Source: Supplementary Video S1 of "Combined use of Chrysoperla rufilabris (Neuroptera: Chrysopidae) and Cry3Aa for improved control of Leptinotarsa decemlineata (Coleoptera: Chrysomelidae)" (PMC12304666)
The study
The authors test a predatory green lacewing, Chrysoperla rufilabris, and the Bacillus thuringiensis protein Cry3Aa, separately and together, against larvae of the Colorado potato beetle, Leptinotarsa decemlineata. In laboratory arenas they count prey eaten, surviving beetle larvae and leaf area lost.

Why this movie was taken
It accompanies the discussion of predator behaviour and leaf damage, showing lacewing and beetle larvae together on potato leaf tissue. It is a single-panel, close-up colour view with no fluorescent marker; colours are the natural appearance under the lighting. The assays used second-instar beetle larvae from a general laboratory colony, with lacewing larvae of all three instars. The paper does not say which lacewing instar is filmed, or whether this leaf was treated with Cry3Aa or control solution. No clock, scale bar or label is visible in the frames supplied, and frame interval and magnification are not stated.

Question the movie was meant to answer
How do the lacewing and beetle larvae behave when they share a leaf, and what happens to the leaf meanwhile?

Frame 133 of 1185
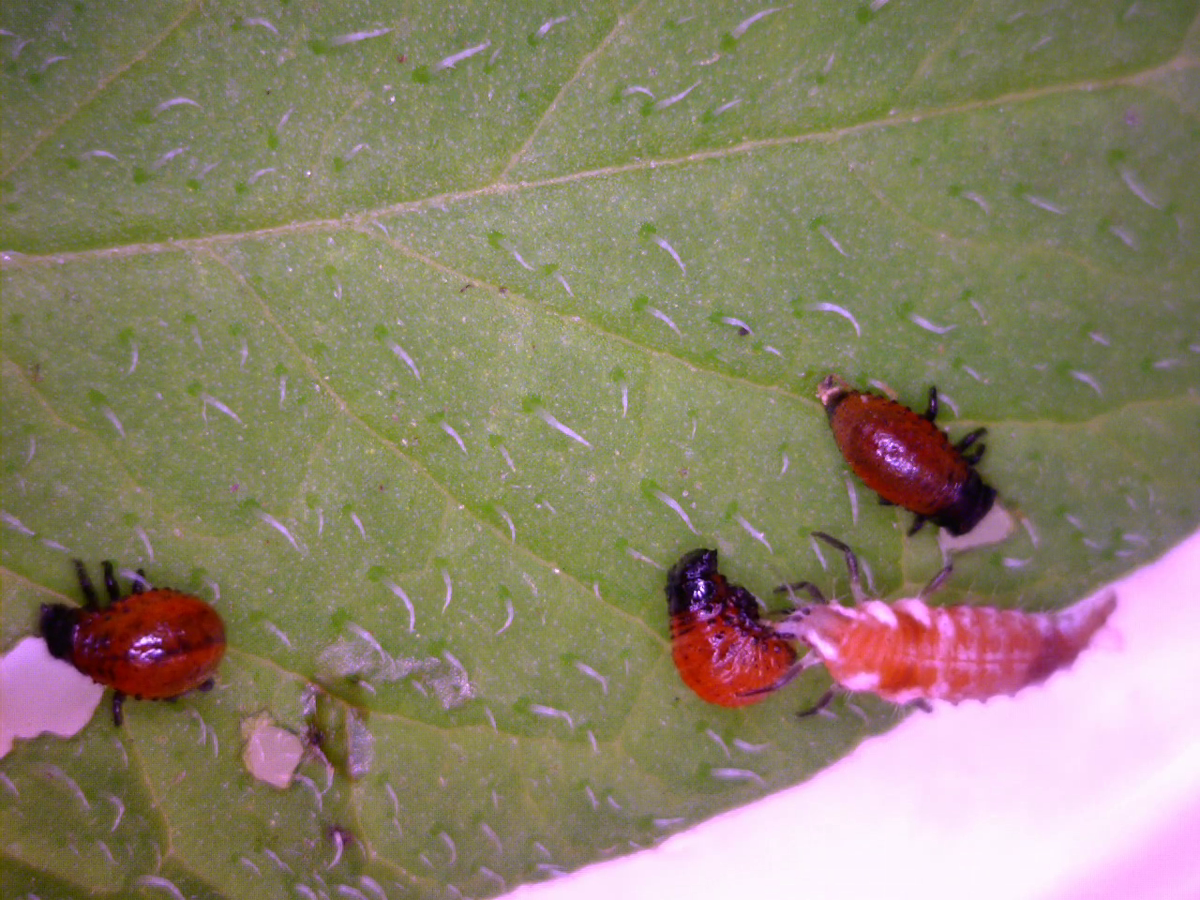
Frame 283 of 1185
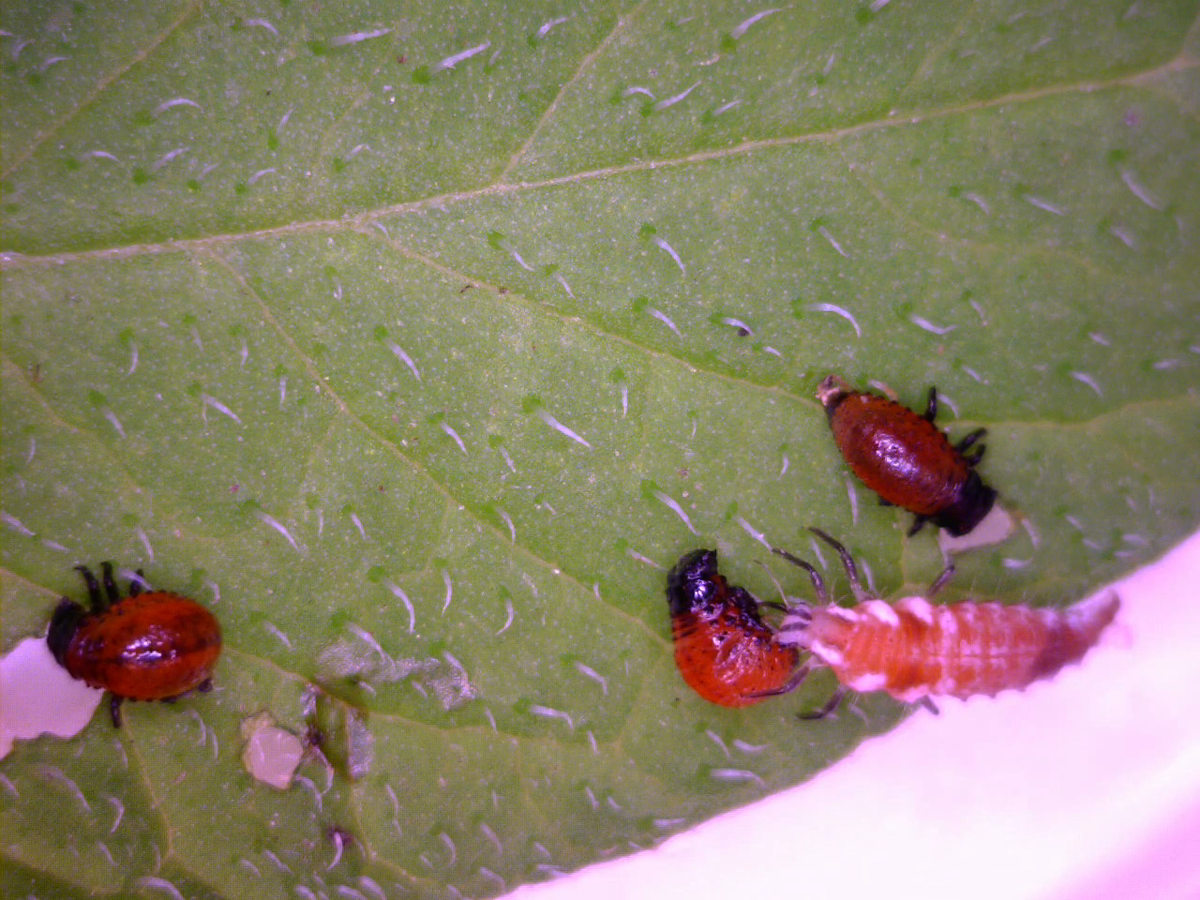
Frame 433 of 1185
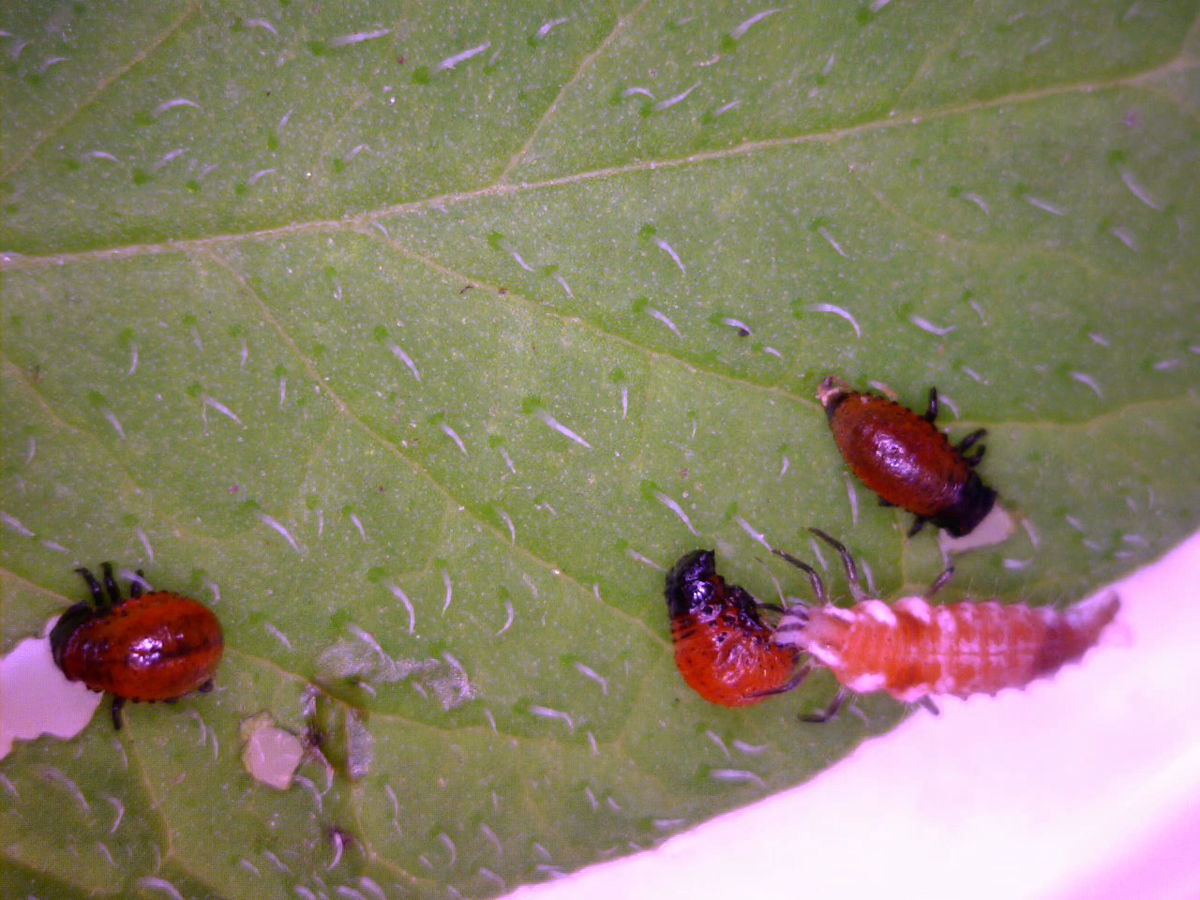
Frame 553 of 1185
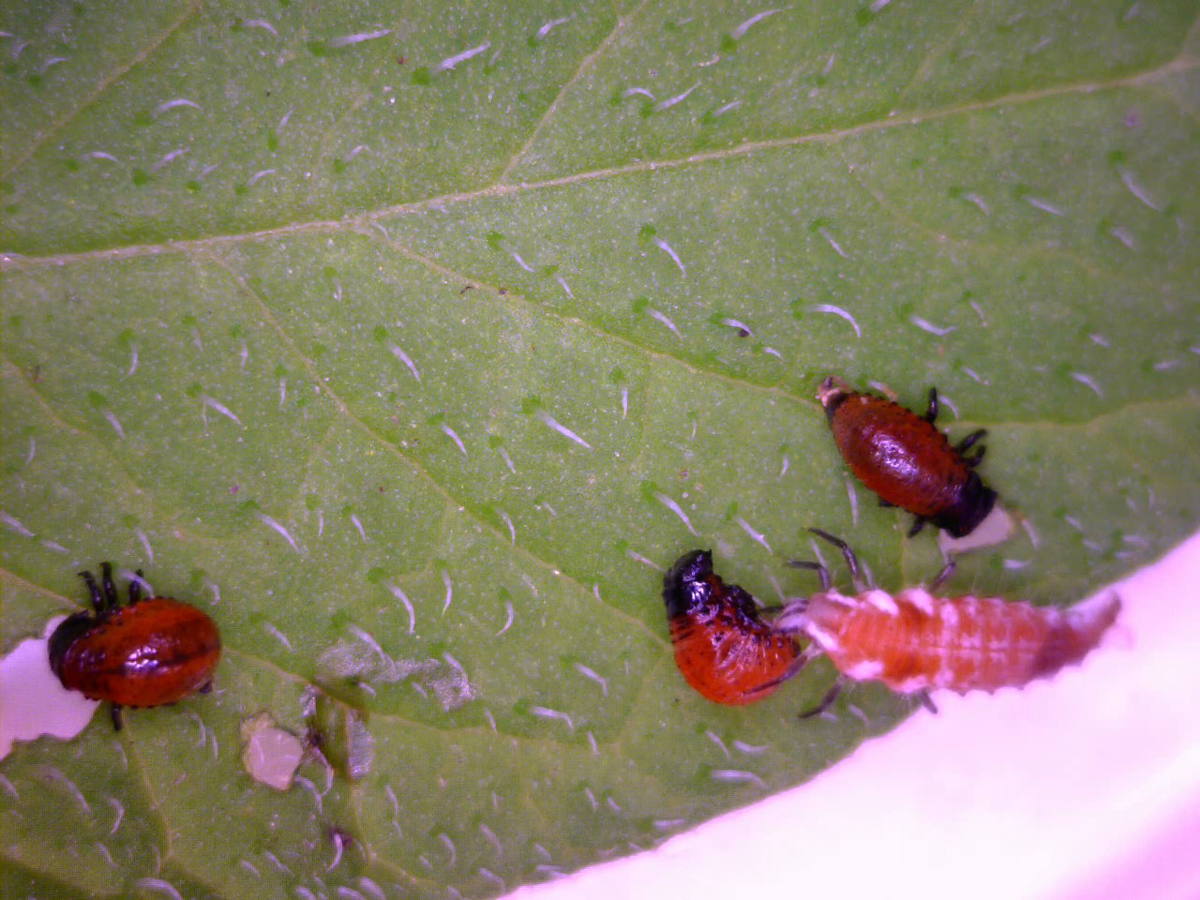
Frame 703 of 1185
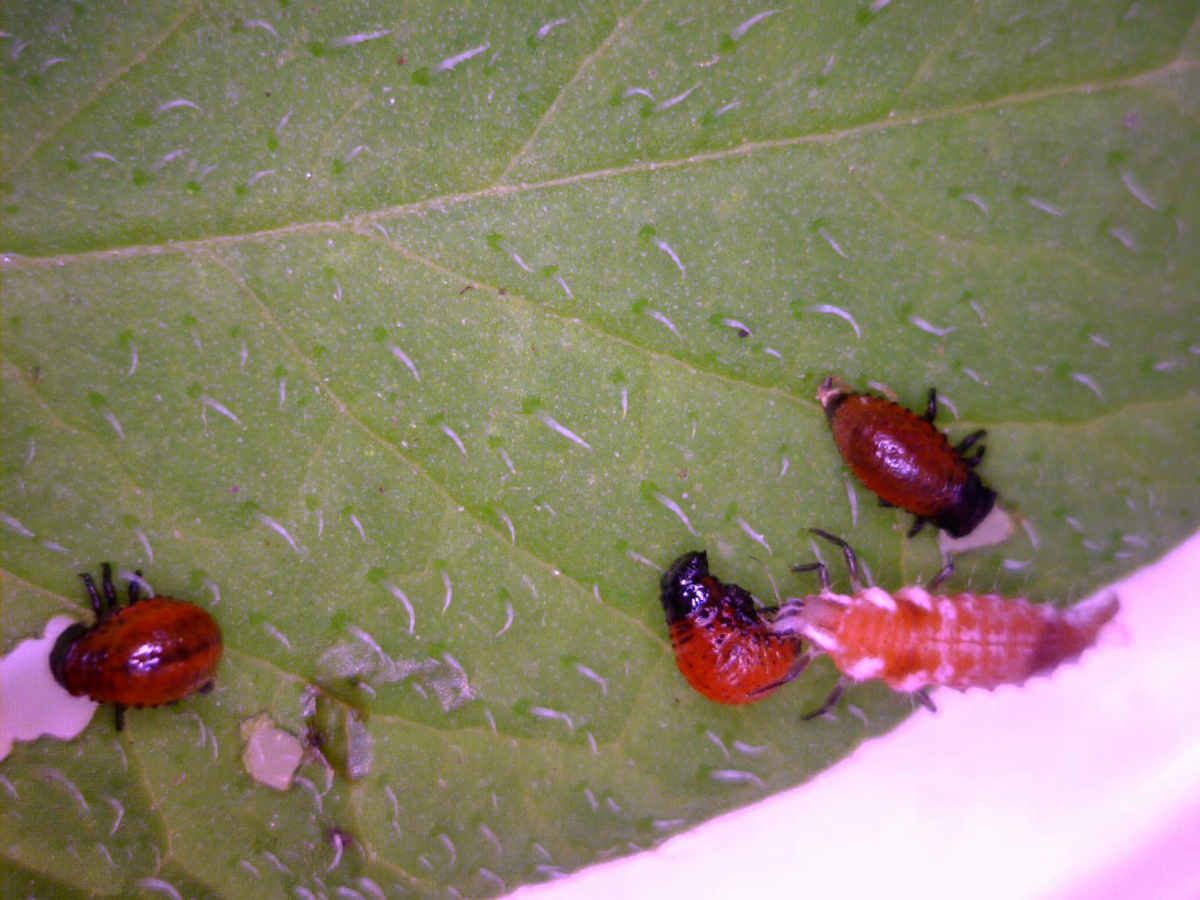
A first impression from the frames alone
The predator repositions one jaw while the other apparently keeps its hold, between long still periods. Seen: the head draws back and turns within 133-283, exposing two slender jaws. One arches toward the prey's leg bases while the other still reaches the flank. A second bout of head and front-body shifts comes late in 433-553 and continues just after, separated from the first by near stillness at 304-433. Established: lacewing larvae use each mandible-maxilla pair as a separate sucking tube and digest prey outside the body. Inference: the two jaws may work as semi-independent drains, with a move triggered when the tissue around one tip is exhausted. If so, the pause lengths would record a local depletion rule, a form of patch foraging inside a single prey. The tips are hidden, so fluid flow and the purpose of the moves are not shown.

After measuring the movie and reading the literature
Feeding lacewing lifts and resets one jaw
In one of six bursts of movement during a meal on a beetle larva, a lacewing larva clearly pulled one of its two hollow jaws free and put it down at a new place, while the other jaw probably, but not provably, stayed in; why it did so is not shown.

A lacewing larva feeds through two curved hollow jaws, each made of mandible and maxilla. Does this animal move one jaw while the other holds, and does that reveal a rule for leaving exhausted tissue? Two needed tests fail at the outset. The second jaw's tip is hidden, and my measure of its outline cannot tell jaw from prey markings. Depletion cannot be tested without visible flow, a clock or more meals.

What is seen is narrower. Measured against the leaf, the head is mostly still and then moves in six bouts. The prey's abdomen stays fixed, so camera drift and a struggling victim are not the cause. A leaf jolt at 731-741 starts no bout.

One of the six bouts, 111-261, contains a clear reset of the far jaw. At 157-167 leaf shows between its end and the prey; at 169-185 it lands on the prey's dark front; at 237-245 it moves again to the prey's edge. While it is free, a thin line still joins head and near flank, so the near jaw probably stayed in. In bout 471-581 the far jaw may lift briefly at 480-494, but it returns to about the same place. Bout 21-81 has ambiguous dips, and the later bouts show no far-jaw withdrawal. The first reader was right about one bout and went too far for the second.

The depletion rule is untested and gets little help. Pauses last 30, 210, 290, 170 and 40 frames, with no steady trend. Visible prey area falls about five per cent but partly recovers, and tilt affects it. In a close relative both food canals enter one chamber and one pharynx, which argues against two fully separate drains. Grip adjustment fits most bouts, since trunk and head move together. Contact with the neighbouring beetle is not fully excluded: a patch near its head moved before the predator's head crossed threshold in two bouts, though the patch may include the lacewing's own leg.

The source paper cites the video only to show that the predator eats one larva at a time, and none of its four figures shows jaw behaviour. The nearest paper opened, PMC11319779, describes the apparatus rather than its timing. What remains new is a single filmed instance in one C. rufilabris larva, of a kind the anatomy would predict. I rate it a modest example of ordinary feeding. Whole meals filmed from the side with a clock would be needed to go further.

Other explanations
1. Local depletion triggers moves. For: the jaw goes to another region once; visible red prey area falls about 5%, from about 5950 to 5670 px. Against: that area also rises at the end (5581 to 5668), steps at bouts and depends on tilt; pauses of 30, 210, 290, 170 and 40 frames show no steady decline (n = 5); frame interval is unknown; new-site placement in 1 of 6 bouts only. About 12%.
2. Grip or posture adjustment. For: trunk moves with head (rho 0.79) and shifts lastingly after the third and fourth bouts; five of six bouts have no clear move to a new site. Against: the far jaw alone is lifted and placed at two successive sites in bout 111-261. About 40% as main purpose.
3. Venom or saliva at a new site. Anatomically plausible, invisible here. About 18%.
4. Disturbance. Against: the leaf jolt starts no bout. The right beetle's body moves at most about 0.6 px per 4 frames, with peak correlation at zero lag (r 0.62), so it does not lead. Left open: the patch near its head gives r 0.76, moved at 115 just before the head crossed threshold at 117, and at 837 before the head at 875; this patch may contain the lacewing's foreleg, so neighbour contact is not excluded. About 12%.
5. Head roll making a fixed jaw look moved. Against in bout 111-261: free end with leaf beyond it at 161-165, contact at 169. Not excluded for dips at 21-81, 480-494 and 530-546. About 7% for bout 111-261.
6. Prey struggling. Against: abdomen stationary. About 3%.

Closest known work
Nearest opened: PMC11319779 (passages), C. carnea and an antlion. Same: paired stylets, each with food canal and venom canal, joining one pre-oral chamber and pharynx. Different: anatomy and venom; I found no description of one jaw being reset in a meal in the passages read. Left as new: one filmed instance, in C. rufilabris on a beetle larva.
PMC12758981 (opened, passages): C. carnea venom system; no jaw-movement record found.
PMC9030806 (opened, passages): curved stylets inject venom and saliva and suck liquefied tissue; form, not behaviour.
PMC6716810 (opened, passages): fossil larva; no feeding sequence found.
PMC7391773 (abstract only): a snake saws with one jaw side while the other holds; distant analogy.
From memory, unverified lead: older lacewing and antlion literature describes alternate stylet movement during sucking. Ten searches did not recover it in open text, so absence from print is not claimed.

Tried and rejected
Frame-difference signals shared compression noise and were replaced by leaf-referenced tracking. The prey-head track in a check jumps after frame 1070 and was not used there. The jaw-gap darkness kymograph mixes jaw, foreleg and prey, so it supports timing only. Far-jaw contrast flags low values in three bouts but cannot separate free from lightly resting jaws (25.2 in both 157-167 and 169-179); near-jaw ridge depth cannot separate jaw from prey marks. Red prey area was rejected as a measure of emptying. The body patch of the right beetle never exceeded 0.8 px per 4 frames, so only its time course was used.

